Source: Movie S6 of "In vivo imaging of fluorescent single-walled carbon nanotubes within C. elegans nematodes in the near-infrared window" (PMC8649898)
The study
The authors feed C. elegans with DNA-wrapped single-walled carbon nanotubes, which fluoresce in the near infrared, to image them inside the living worm. They also test whether the nanotubes affect the animals.

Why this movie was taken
It is part of the biocompatibility test. Ten synchronized adult wild-type (N2) worms were placed on each agar (NGM) plate spread with 0.5 mg/L nanotubes or with 0.1 M NaCl as control, allowed to lay eggs at 20 °C, and filmed after 4 h and 24 h. This movie is the NaCl control at 24 h, with no nanotubes. It is a single brightfield panel in grey, with no fluorescent marker, taken with a 20x objective. Scale bar 100 µm. The printed clock runs from 0 to 1977 sec; the paper does not give the frame interval or playback speed.

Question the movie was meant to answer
How, if at all, do control worms move after 24 h on the plate, as a reference for nanotube-exposed worms?

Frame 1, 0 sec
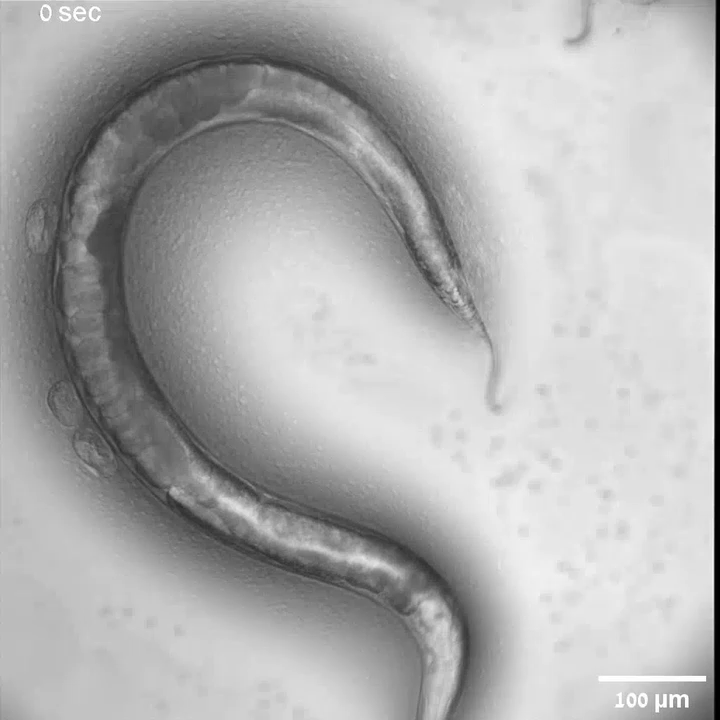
The system is an adult *C. elegans* hermaphrodite on agar, a transparent worm that crawls by sending alternating dorsal and ventral bends along its body. Cholinergic motor neurons excite body-wall muscle on one side while GABAergic neurons relax the opposite side, and the pressurized body and elastic cuticle turn those contractions into bends that push against the surface. Inside, the intestine runs alongside the gonad, where oocytes mature, are fertilized and pass into the uterus, then leave through the mid-body vulva. This no-nanotube control tests whether these behaviours persist after 24 h on the salt-treated plate.

The worm holds two opposing bends, a deep one behind and a shallower one toward the front, a posture consistent with crawling, though one still cannot show whether it is moving. Its tail tapers to a fine whip; at the other end the rear of the clear pharynx just reaches the edge of the field, so only the nose is out of view. The body is smooth and turgid, arguing against gross collapse. Block-like units line much of the mid-body, probably oocytes, embryos or both, beside more uniform tissue I cannot assign confidently. Three ovals about 50 µm long lie along one flank of the mid-body and match laid eggs, so reproduction has probably occurred here, although this worm need not be the mother. The thin curved object at the far edge could be a young larva.

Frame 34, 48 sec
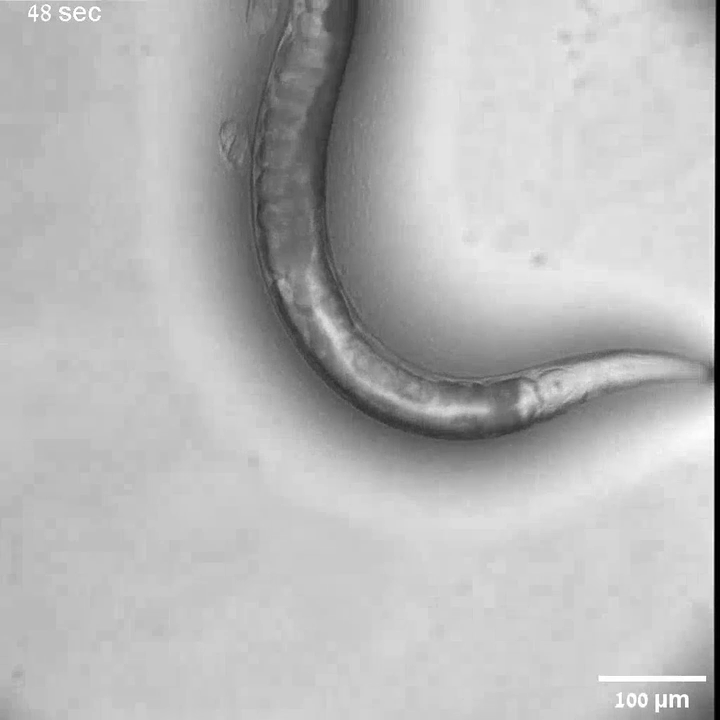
The worm is crawling forward, head first, as bends travel tailward along its body. Internal landmarks pass through each curve, and the tail is drawn along the path behind them. In other work, this gait is driven by AVB interneurons and B-type motor neurons, with stretch feedback passing each bend to the segment behind. The field was repositioned, so frame-to-frame displacement overstates travel. Against stationary debris, the late advance is about 55 µm in 9 s, and the gonad's front covers roughly 280 µm in the first 39 s, or 6–7 µm/s by the printed clock. That clock is doubtful: the study's 4 h control movie, with as many frames, is stamped 80 ms per frame, about 18 times faster. At that rate this worm would cover 110–130 µm/s, close to the mean of wild-type adults on food (PMC4814519), so ordinary crawling is likelier than sluggish dwelling.

The head is now visible, bent sharply off the trunk's line. Its clear anterior is the pharynx, which meets the denser intestine; pumping cannot be judged. The block-like mid-body contents travel with the worm and stay intact. At least one egg also advances alongside it while debris stays still, probably held by the liquid film or stuck to the cuticle, so an egg's position beside the worm need not mark where it was laid.

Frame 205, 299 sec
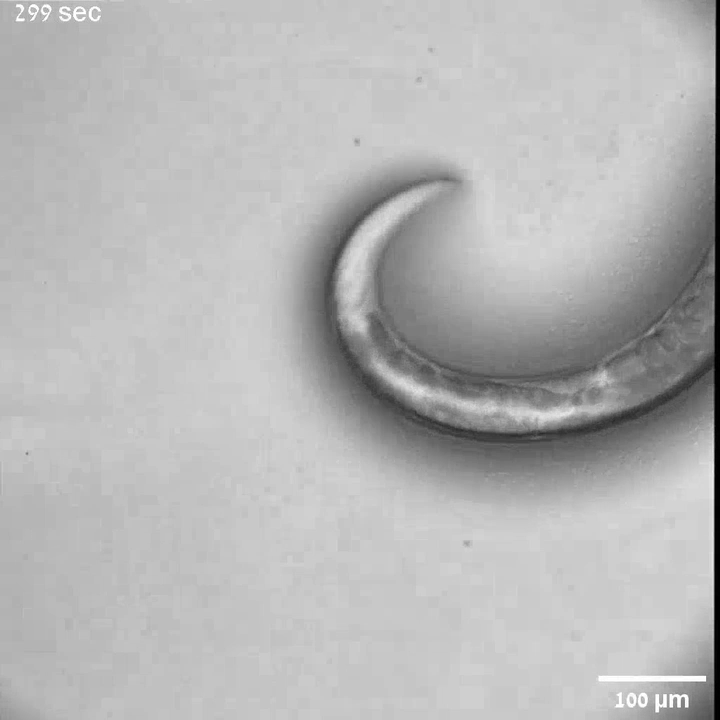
The worm backs up, makes a full omega turn, crawls on and then begins the same sequence again. From 61 to 92 s agar marks stay still while the pharynx–intestine junction retreats about 280 µm, and the dorsal bend slides from the gonad's front toward the pharynx, so drive has probably switched from AVB/B-type to AVA/A-type neurons. The head then curls to the flank where the eggs lie, presumably ventral. By 132 s the pharynx lies beside the hind body; the head slides past, and the deep bend passes tailward until the tail swings free by 158 s. In other work RIV and SMD neurons start this ventral bend, most often after a long reversal (PMC3614513).

A deep dorsal arch follows from 193 to 220 s, and the worm is nearly straight at 259 s. Between 277 and 294 s the gonad's front slides back about 200 µm, and by 299 s the head is hooking ventrally again. Strong bending both ways argues against one-sided muscle or motor neuron failure.

Two eggs lie in the hollow of the loop from 123 to 158 s and shift far less than the trunk, ending beside the hind body. They are probably caught in the liquid film, and the flank is bare from 202 s.

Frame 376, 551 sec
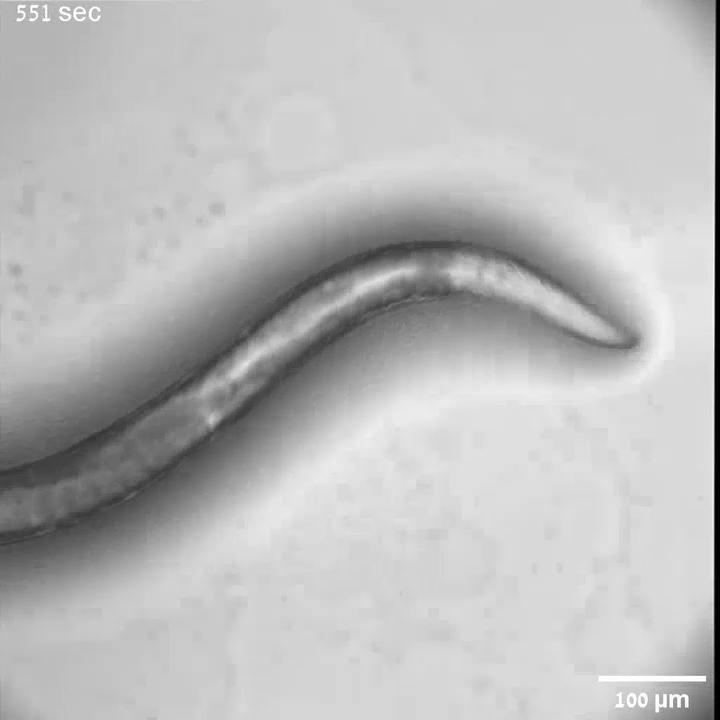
The worm completes a second omega turn and then resumes forward crawling. At 308–325 s the loop closes, with the head reaching the hind body and sliding past it, on the same presumed ventral side as the first loop. By 338 s its anterior has left the loop on a nearly reversed course, while the trunk and whip-like tail still follow around the bend. The loop opens straight out of the backing seen at 277–294 s, so this is again a reversal followed by a head-led turn whose deep bend passes tailward.

From 360 s the head keeps broadly the same heading, with bends alternating on both sides. Steep-turn drive has probably subsided while the forward AVB/B-type circuit again sets the rhythm. The head changes side about every 20–25 s by the clock; at 80 ms per frame a full cycle would be about 0.4 Hz, near the 0.47 Hz of forward crawling in other work (PMC7986531). Against marks on the agar, the head advances about 350 µm between 506 and 551 s, or 8 µm/s by the clock, so travel is sustained and its apparent slowness is probably a timing error.

The clear pharynx, intestine and box-like units keep their order through these bends; the units' position suggests oocytes in the anterior gonad arm. No egg lies in the second loop. The worm passes two eggs at 360–374 s and then a slender object that is probably a larva, but no laying is visible.

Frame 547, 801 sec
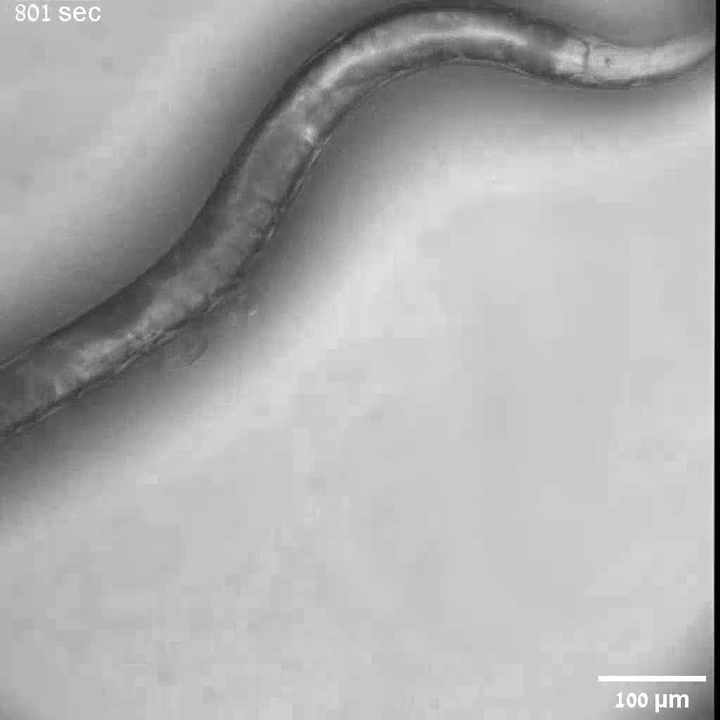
The worm crawls, nearly stops to probe with its head, bends deeply to the presumed ventral side, and then reverses. From 639 to 661 s the gonad's front hardly moves while the head flips side every few seconds by the clock, so head circuits are probably oscillating over an almost idle trunk. From 678 s the head turns steeply ventrally, and the bend passes back until it lies over the mid-gonad at 718 s.

Between 722 and 744 s the body slides back through that bend. Its apex moves from the mid-gonad to the gonad's front and on to the anterior intestine, while the gonad's front retreats about 400 µm. Field movement cannot make a bend pass internal landmarks, so drive has probably switched to AVA/A-type neurons. The head then flings toward the dorsal side and stays curled there until about 771 s, before forward crawling resumes with shallower bends by 801 s. No omega loop closes.

Two eggs lie beside the mid-body on the side of the blocky contents by 674 s. The flank was bare earlier in the interval, as far back as it was visible, so they were laid or picked up out of view; no expulsion is seen. The gonad's front passes close to them during the reversal and stands over 200 µm ahead again by 801 s, so the eggs slip along the flank rather than sticking to it.

A dark spot in the clear pharynx is probably the terminal-bulb grinder; pumping cannot be judged.

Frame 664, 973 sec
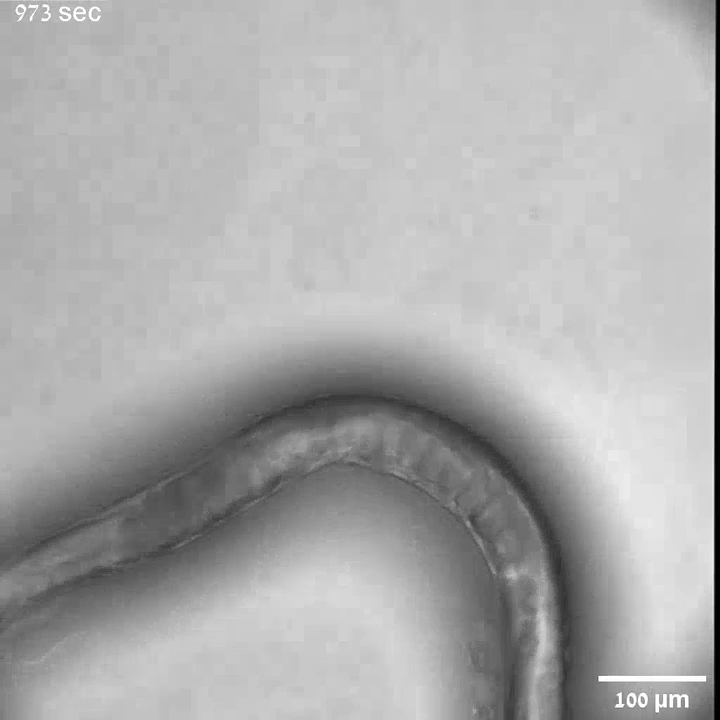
The worm makes a long reversal that ends in a steep turn to the presumed ventral side. Until 854 s it crawls forward. From then to 938 s, with the agar background still, the pharynx–intestine junction retreats about 0.6 mm along the body's path. The ventral bend moves from the gonad over the anterior intestine to the neck, and a dorsal bend follows from behind, reaching the anterior intestine by 929 s. These headward waves fit AVA/A-type drive. The head keeps swinging to both sides meanwhile, so its own rhythm is not switched off.

At 942–947 s the head sweeps more than 120° to the side where the eggs lie, and the worm moves off forward. By 973 s the trunk is sliding through the new deep ventral bend, and the head has passed out of view. In other work long reversals tend to end in such ventral turns, started by RIV and SMD neurons (PMC3614513). No closed omega forms here.

The blocky units stay in sequence as the wall curves around them, fitting cells or embryos in a flexible gonad. The outlined bulb at 916 s supports the grinder identification. The eggs lie behind the gonad's front at 845 s but beside the anterior intestine at 960–973 s. The body has therefore slid back past them during the reversal, while the liquid film still holds them close.

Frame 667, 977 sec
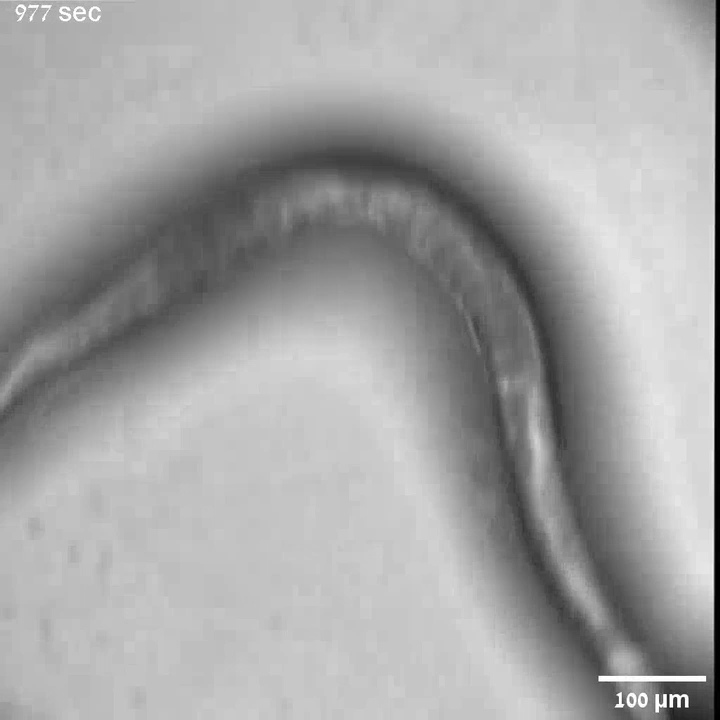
The worm is crawling forward through its deep ventral bend. Over these 4 s the whole fold shifts about 220 µm in the field, mostly because the field was repositioned, but after allowing for this the gonad's front still advances roughly 40 µm away from the bend. The apex falls correspondingly further behind it along the blocky units. Ventral muscle contraction is therefore probably being handed tailward while the worm keeps its new heading, as B-type motor neurons with stretch feedback would do. At about 10 µm/s by the clock, the pace matches the earlier forward crawling.

Behind the blocky units the trunk bends shallowly the opposite way, so alternating muscle drive persists on both sides of the turn, and the pressurized body curves without kinking.

Loss of focus softens the gonad boundaries, so their fading is not tissue change, and blur prevents the eggs beside the anterior intestine from being followed.

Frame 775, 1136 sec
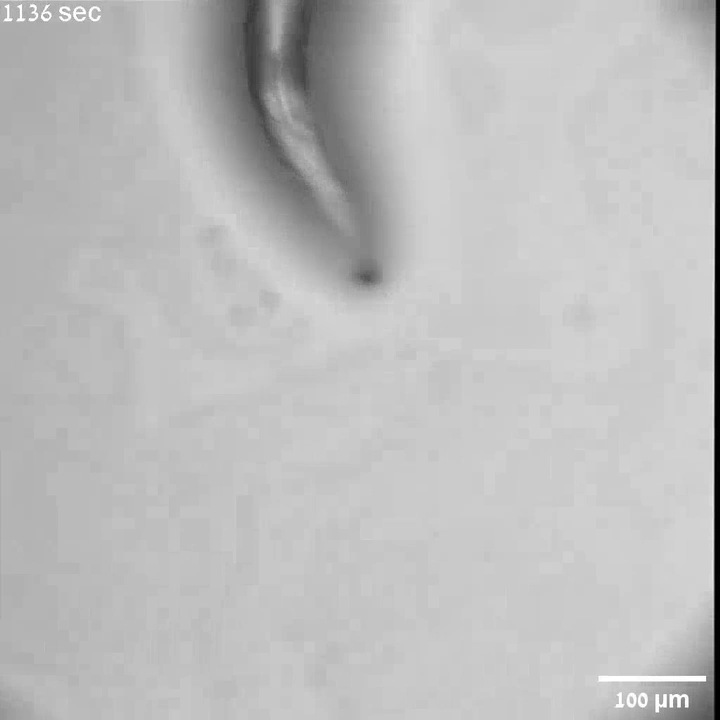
The worm finishes its turn by crawling forward, then backs up and turns ventrally again. Until 1000 s the gonad leaves the deep bend at about 8 µm/s by the clock. At 1026–1043 s, with the field nearly still, the gonad's front retreats about 280 µm and the dorsal bend ahead of it straightens, so the A-type circuit has probably taken over briefly. The head then curls strongly to the egg side by 1057 s. As forward crawling resumes, that bend passes back to the gonad by 1074 s, and S-shaped waves follow to 1114 s. This is the same sequence as the earlier turns without a closed loop: reversal, ventral bend of the head, new heading.

Two egg-like ovals accompany the trunk throughout. They lie beside the anterior intestine from 982 to 999 s, near the gonad's front at 1057 s and farther back on the gonad by 1109 s. They drift headward along the flank during backing and tailward during advance, as objects trapped in the film would. No expulsion is visible.

The head comes back into view at 1118 s, and the pharynx–intestine junction is clear at 1131 s. Most of its shift to 1131 s comes from repositioning of the field; between 1131 and 1136 s the marks on the agar stay still and the tip moves only about 55 µm.

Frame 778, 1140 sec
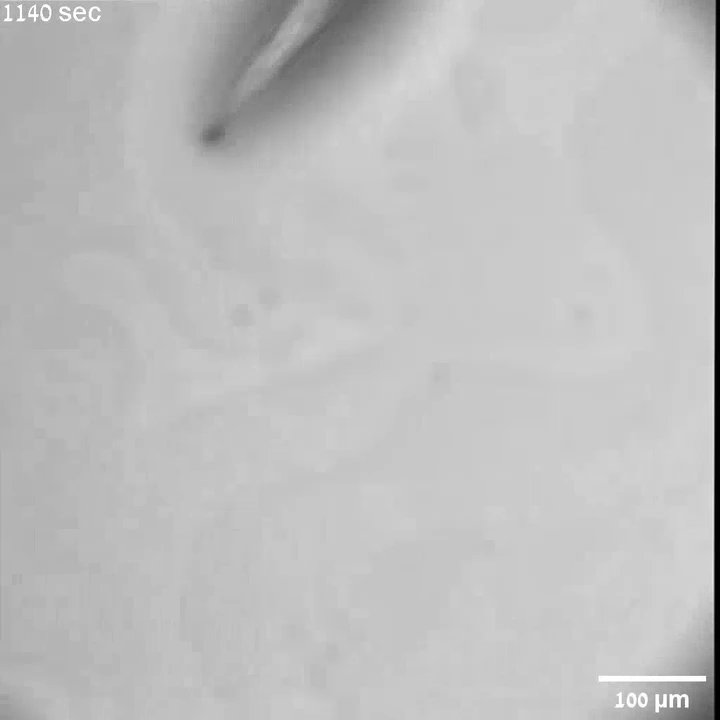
The worm is swinging its head to the opposite side while drawing it back, a combination that fits a head sweep with the start of a reversal. In 4 s the tip has shifted about 195 µm, the visible end has rotated by roughly 60°, and about 100 µm less of it remains in view. Spots and a faint track on the agar stay in place, and they had moved with the plate earlier, so the field has not been repositioned and the retreat is the worm's own.

The tip lands about 80 µm off its former body track, as expected of a head that steers rather than a tail that is towed, and this end carried the pharynx moments ago. Head and neck muscle has probably switched contraction sides. In other work, AVA interneurons and A-type motor neurons drive backing, but with the trunk out of view no backward wave can be confirmed.

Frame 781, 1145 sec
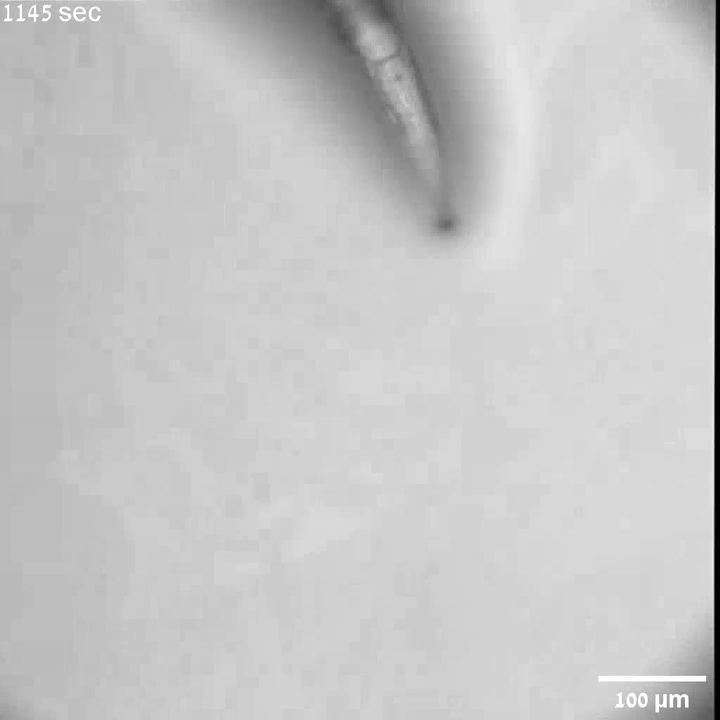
The worm reverses its head sweep again while still backing up. In about 5 s its visible end rotates roughly 60° to the other side, so contraction has probably switched sides once more. The agar marks have shifted together by about 180 µm, so the extra body now in view comes from repositioning of the field, not forward extension. Measured against those marks, the tip moves about 240 µm, mostly sideways, but also draws back roughly 95 µm, so the retreat that began moments earlier continues.

Sharper focus shows the pharynx with the grinder as a small dark spot and, about 165 µm from the tip, the curved boundary where pharynx meets intestine. This confirms that the head is the trailing end of a reversal. The head keeps sweeping while the body retreats, so the head rhythm persists under backward drive, which other work assigns to AVA and A-type motor neurons; the trunk wave itself is out of view.

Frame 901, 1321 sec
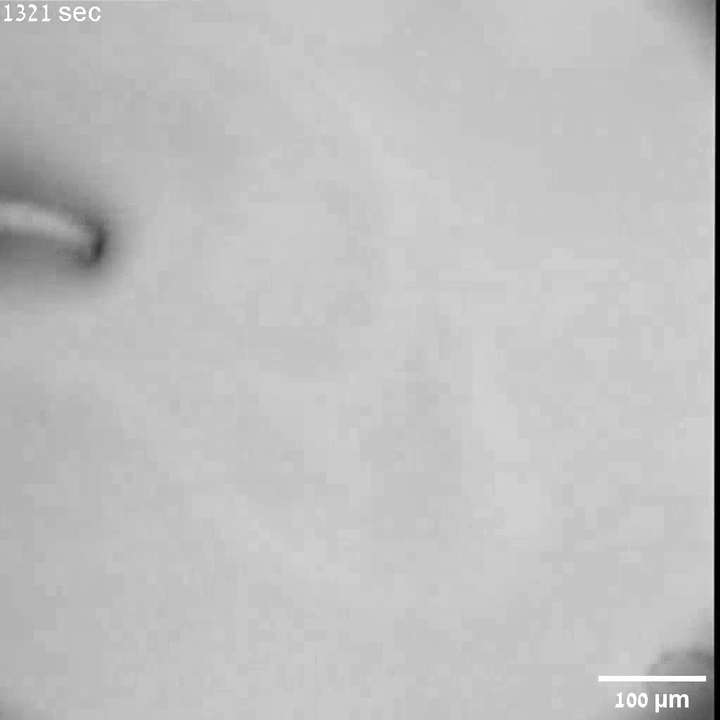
The worm ends one reversal, makes a fast forward run and then backs up again. By 1154 s the pharynx–intestine junction has finished retreating, and the head and anterior trunk hold a deep bend to the presumed dorsal side. At 1176–1184 s the head sweeps more than 120° ventrally and forward crawling starts. Between 1180 and 1211 s the gonad's front covers about 0.7 mm over the agar, near 25 µm/s by the clock and roughly three times the earlier forward pace. The dorsal bend passes back from the gonad toward the tail, and the ventral bend follows it from the anterior intestine onto the gonad. B-type drive is probably strong here. Repeated repositioning of the field hides how far the run continues after about 1215 s.

From 1290 to 1321 s faint curved tracks on the agar shift only with the field, while the tip retreats roughly 270 µm, near 9 µm/s, ending close to its former body line. Grinder and pharynx–intestine boundary are sharp at 1290 and 1299 s, about 160 µm from the tip, so this is the head trailing a reversal, driven in other work by AVA and A-type motor neurons. It bends to both sides as it goes. A slender curled body, probably a larva, lies ahead of it at 1307–1316 s.

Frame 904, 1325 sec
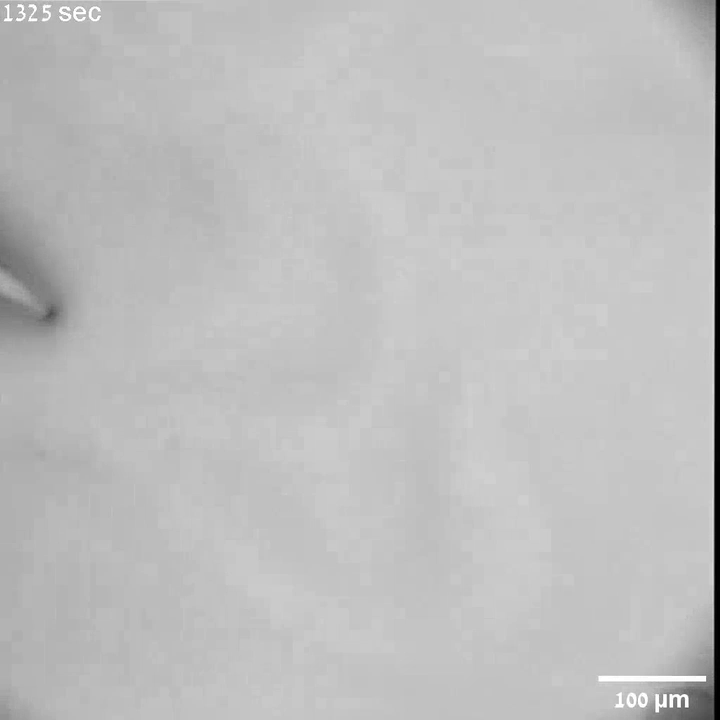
The worm probably keeps backing up. Faint streaks on the agar have shifted together by about 40–60 µm, so the field was repositioned and that accounts for most of the head tip's roughly 75 µm sideways displacement. After allowing for this, the tip has drawn back only about 40 µm in 4 s, near 10 µm/s and close to the pace of the previous half minute. A steady pace fits a headward locomotor wave still running in the unseen trunk rather than a twitch of the head alone.

The visible end also tilts by about 20–25° and loses its blunt, slightly hooked look, so muscle contraction along the head has probably shifted modestly. The tip sits 20–35 µm off its former body line, as expected of a head that steers during a reversal. Blur and the field edge hide the pharynx, but the head is the same end that showed its grinder half a minute earlier.

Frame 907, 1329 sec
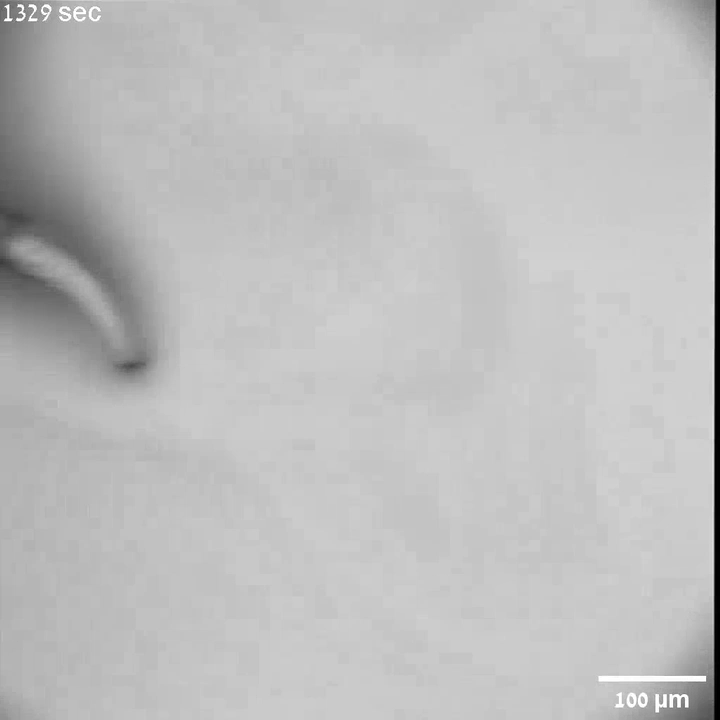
The worm is now sweeping its head sideways, with little further withdrawal, so the reversal is probably ending. The streaks on the agar have shifted together by about 125 µm, so repositioning of the field accounts for the longer stretch of body now in view. After allowing for this, the tip has moved roughly 65 µm in 4 s, mostly across the body's former line, and the last part of the body has curled by about 30°. Head and neck muscle on the inner side of the curve has probably contracted while its partner relaxed.

The bright interior ends about 165–170 µm from the tip, in keeping with the pharynx–intestine boundary seen in this end earlier, although blur and the nearby field edge hide the grinder. Sideways steering as backing stops is what a worm does when it chooses a new heading, but the trunk is out of view and the direction of its wave cannot be read.

